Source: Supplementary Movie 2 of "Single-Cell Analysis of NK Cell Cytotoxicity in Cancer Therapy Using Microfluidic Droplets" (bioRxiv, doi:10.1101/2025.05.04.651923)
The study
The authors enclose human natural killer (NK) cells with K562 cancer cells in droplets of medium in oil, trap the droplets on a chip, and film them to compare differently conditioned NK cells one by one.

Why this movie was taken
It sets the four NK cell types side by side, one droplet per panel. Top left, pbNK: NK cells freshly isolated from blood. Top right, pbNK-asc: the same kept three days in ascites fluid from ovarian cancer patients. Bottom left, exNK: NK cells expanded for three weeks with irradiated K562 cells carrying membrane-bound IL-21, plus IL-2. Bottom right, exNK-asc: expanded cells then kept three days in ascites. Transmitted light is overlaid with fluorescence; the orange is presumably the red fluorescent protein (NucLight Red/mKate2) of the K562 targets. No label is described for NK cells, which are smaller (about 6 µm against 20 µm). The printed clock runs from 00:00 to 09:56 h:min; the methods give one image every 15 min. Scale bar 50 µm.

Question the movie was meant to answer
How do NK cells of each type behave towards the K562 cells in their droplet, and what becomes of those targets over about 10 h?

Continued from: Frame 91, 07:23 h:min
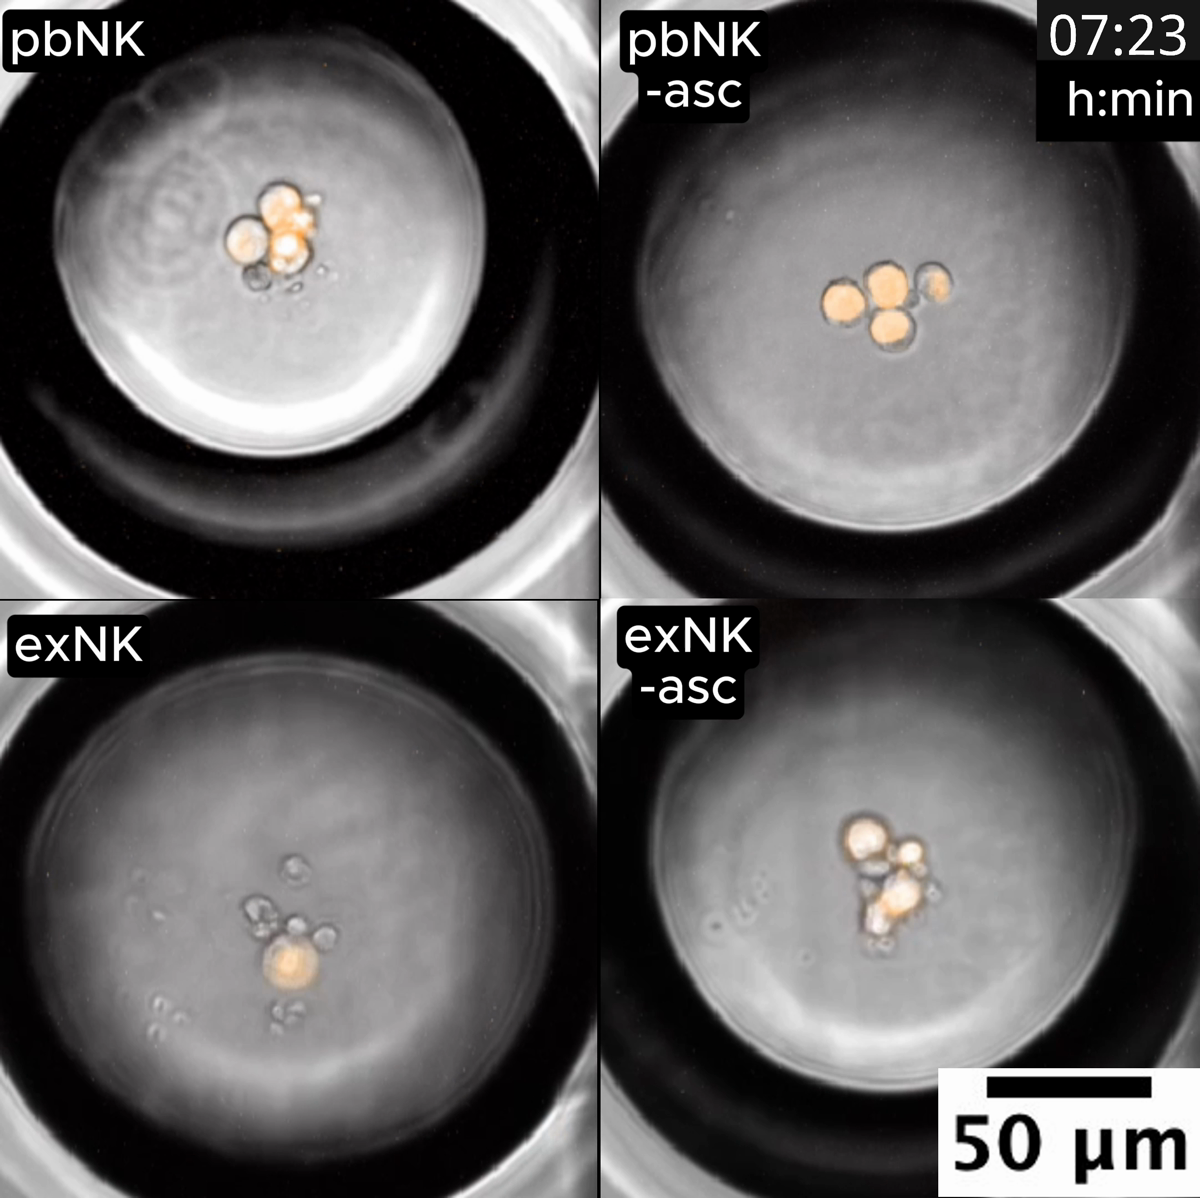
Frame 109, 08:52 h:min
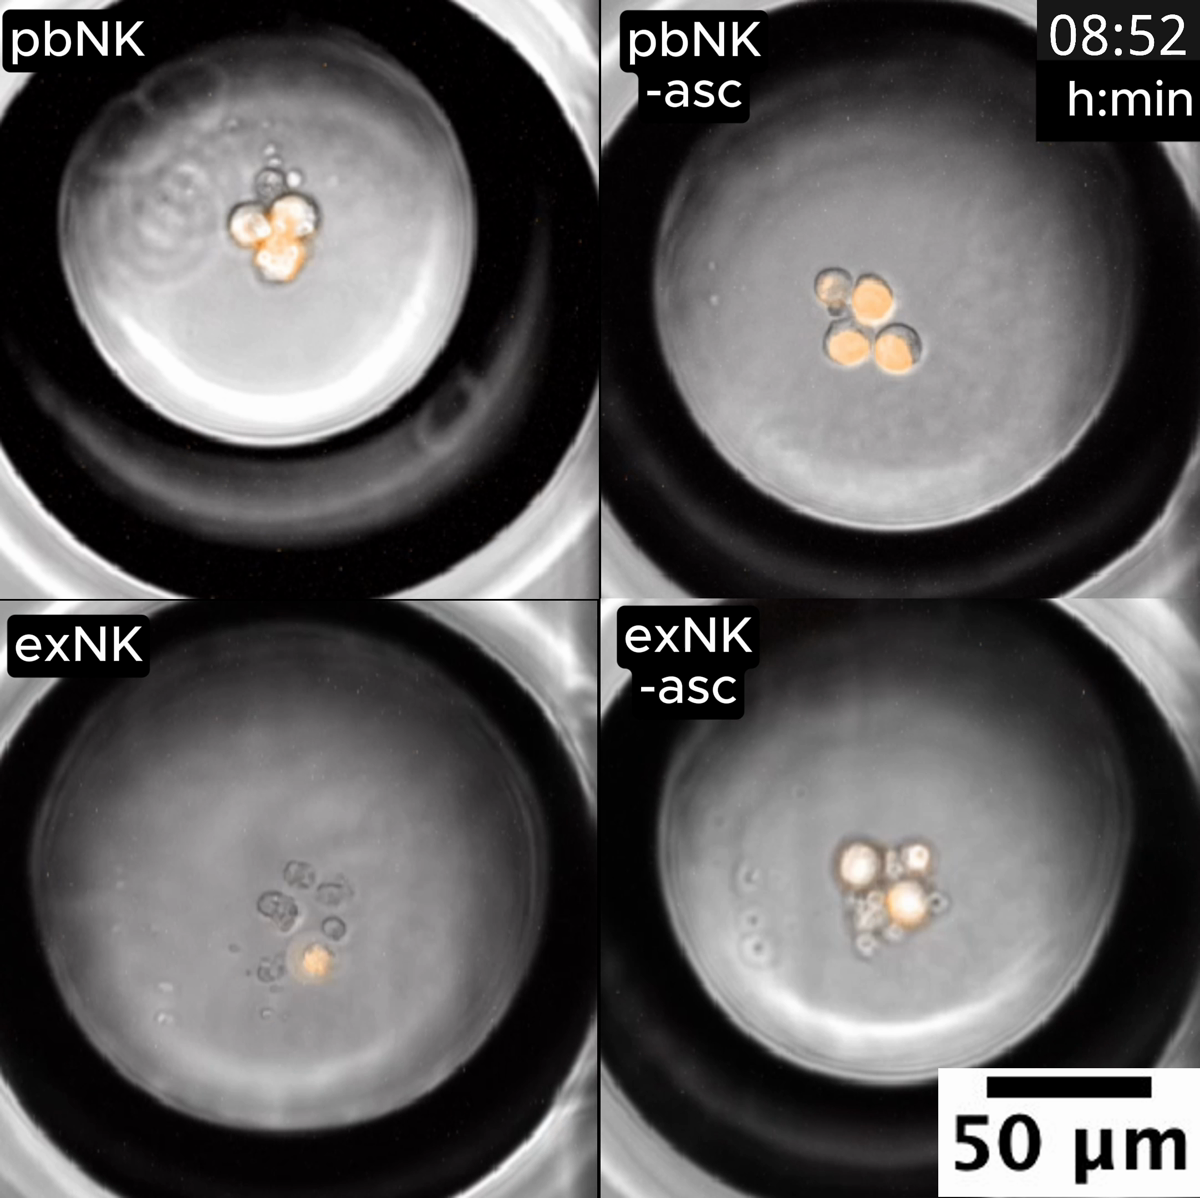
The last exNK target condenses step by step. Its reporter core narrows from about 14 µm at 07:23 to 13 µm at 07:52 and 10 to 11 µm from 08:07, and by 08:52 it is lumpy inside a faint halo that keeps roughly the old cell width. The bodies around it are in focus over most of this time, so focus alone does not explain it. A shrinking, reporter-dense nucleus within a fading cell body resembles apoptotic condensation with some leakage. A smooth sphere of about 6 µm touches it for much of the interval, so a late granzyme hit or death-receptor killing is plausible; stress could contribute.

With exNK-asc, both large targets are round or oval and reporter-filled. Beside one of them a cluster of pale vesicles with little reporter has built up, probably what is left of earlier victims.

In the pbNK droplet the dark sphere stays with the cluster, often against a round target, without visibly rupturing it. One of the rounded bodies becomes lumpy and fringed with clear blebs from 08:07, which may be slow apoptosis of the target the NK cell had left, though overlap prevents tracing its identity. Two others remain round.

Three pbNK-asc targets still appear intact. The smallest keeps its weak, grainy reporter, with the 5 µm NK-like sphere beside it.

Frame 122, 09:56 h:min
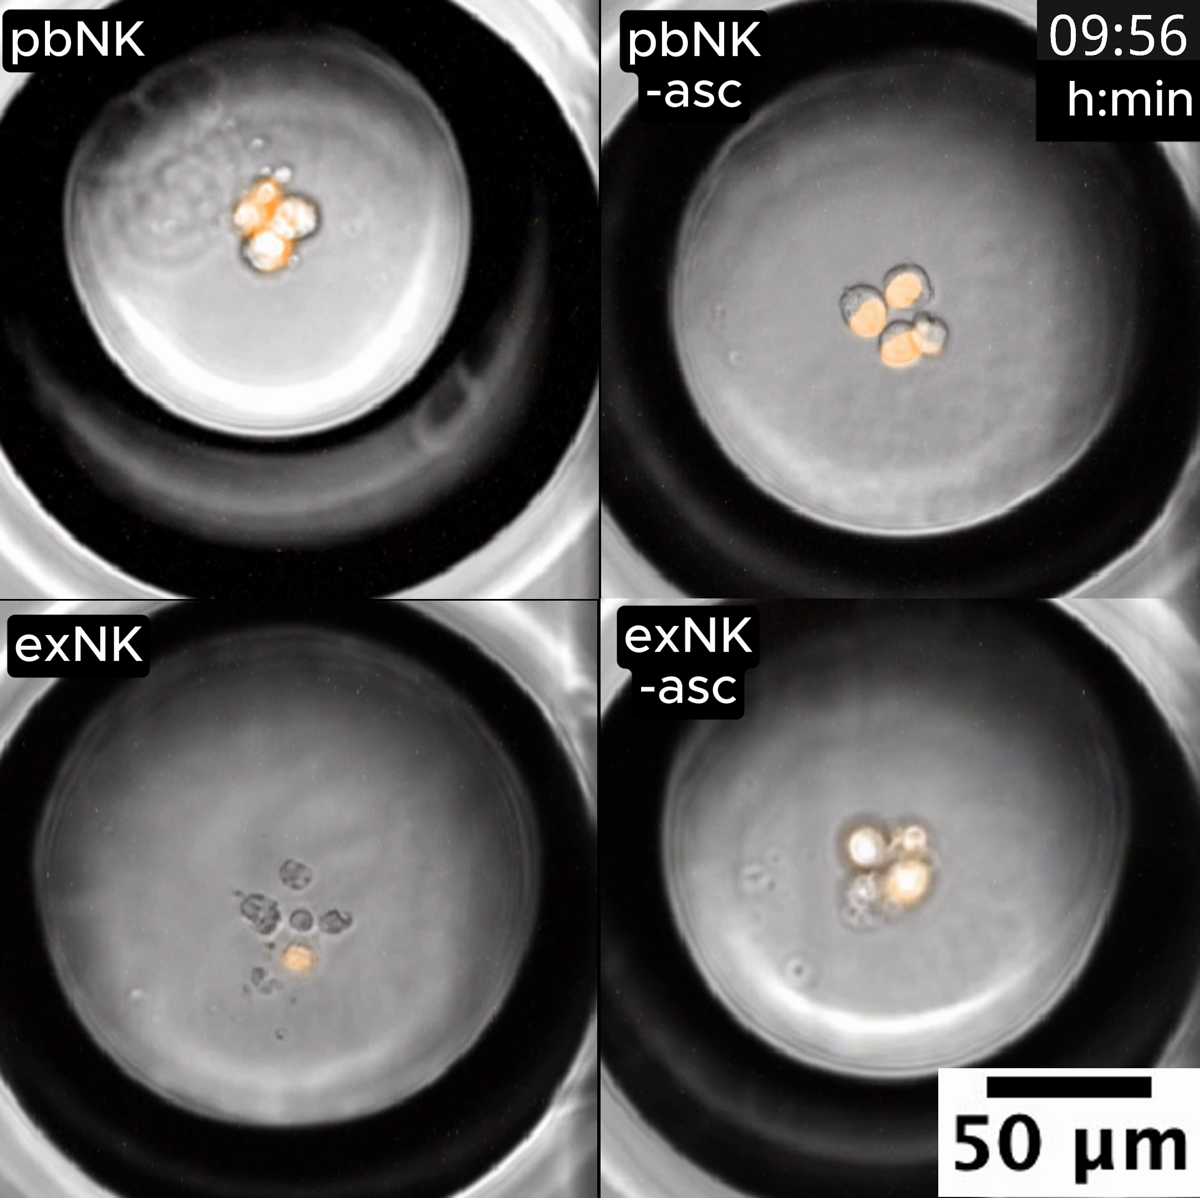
By ten hours the four encounters have diverged. The exNK droplet holds no intact target: its last K562 cell stays a lumpy core about 10 µm wide with a faint remaining halo. The core still carries reporter, which fits a condensed nucleus in a dying cell; a smooth NK-sized sphere remains close by.

With exNK-asc, the pale vesicles beside the targets draw together from about 09:21 into a rounder, granular mass with little reporter, probably dead-cell remnants whose membranes have failed. Two sizeable targets still hold reporter, along with one small bright fragment. Ascites-treated expanded cells therefore probably killed, but incompletely.

Fresh pbNK cells leave two large, reporter-filled targets pressed against several smaller bright pieces. The dark sphere is last clear around 09:11 and is then lost within the cluster, so any continuing attack cannot be followed.

With pbNK-asc, three targets remain intact. The roughly 5 µm sphere sits among them at 09:36, apart from the weakly labelled cell, which supports a separate NK cell. That cell is as dim as it was at the start and has not visibly ruptured.

The expanded cells without ascites removed most targets and the ascites-treated fresh cells none for certain, but pbNK and exNK-asc end alike. Single droplets with different NK numbers cannot establish that expansion boosts killing or that ascites dampens it.

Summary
An NK cell must contact a K562 target, recognise it and deliver a lytic or death-receptor signal. The target then ruptures and loses its reporter, or shrinks and blebs with reporter retained. All four droplets start with four apparent targets. Damage begins within 15 min with both exNK and pbNK. With exNK, two targets are lost by 01:28 (a pale ghost and an 8 µm remnant) and a third collapses between 02:13 and 02:27. The last loses its sharp edge by 07:23 and condenses to a lumpy core of about 10 µm by 09:56. With exNK-asc, a target that was dim from the start breaks up by about 01:15 and a second fragments between 03:41 and 04:11; two sizeable targets remain at 09:56. With pbNK, one target is lobed by 00:14 and ends as fragments. A second carries an NK-sized body for more than five hours without rupturing; the body is outside the cluster at 05:54, and one target becomes lumpy from 08:07. Two large targets remain. With pbNK-asc, three targets persist unchanged beside a 5 µm NK-like sphere, and a smaller fourth is dim from the outset.

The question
The movie answers partly. Target fate is clearest: exNK leaves no intact target, exNK-asc and pbNK each leave about two, and pbNK-asc leaves three plus one doubtful small cell (09:56). Fresh cells did not start later than expanded ones, but they destroyed fewer targets. In other work most resting NK cells, about three quarters, never kill K562 (PMC4820656), so one pbNK droplet says little about its group. NK behaviour is resolved only in part: the 8 µm body in pbNK, the 5 µm sphere in pbNK-asc and a 6 µm sphere in exNK are good NK candidates, and in the first two contact lasts for hours without visible rupture. Synapses and serial killing by one cell cannot be demonstrated, and clusters may drift with droplet flow. With one droplet per condition, uncertain NK numbers and no target-only control, the effects of expansion and ascites remain suggestive.

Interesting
First, targets seem to die in two ways: early exNK victims lose reporter, whereas the first pbNK target breaks into lobes that keep it. The target labelled as meeting a cytotoxic NK cell in Supplementary Movie 3 also becomes lobed while keeping its reporter. This could reflect perforin lysis versus apoptosis, or differences in dose; elsewhere granule killing is fast and FasL killing slow (PMC5216932). Confidence is moderate for the appearances and low for mechanism; caspase and membrane-integrity dyes, with perforin or death-receptor blockade, would test it.

Second, the pbNK body stays on one target from 00:14 to 05:39 and then appears beside the cluster, with no rupture of that target in between. It could be a non-lytic synapse, a cell-in-cell event or a slow kill. Confidence in the long contact is fairly high, in its meaning low. In other work ascites lengthens non-lytic contacts of an NK line (PMC13719564), but these fresh cells saw no ascites. Labelled NK cells and a degranulation reporter would help.

Third, the pbNK droplet narrows from roughly 146 to 125 µm, about 30% volume loss if it is spherical. Rising osmolarity could stress both cell types, but it is probably not enough to kill: in Supplementary Movie 3 a droplet labelled non-cytotoxic shrinks by about a quarter around a target that was still round and smooth wherever it could be seen. Target-only droplets would settle it.

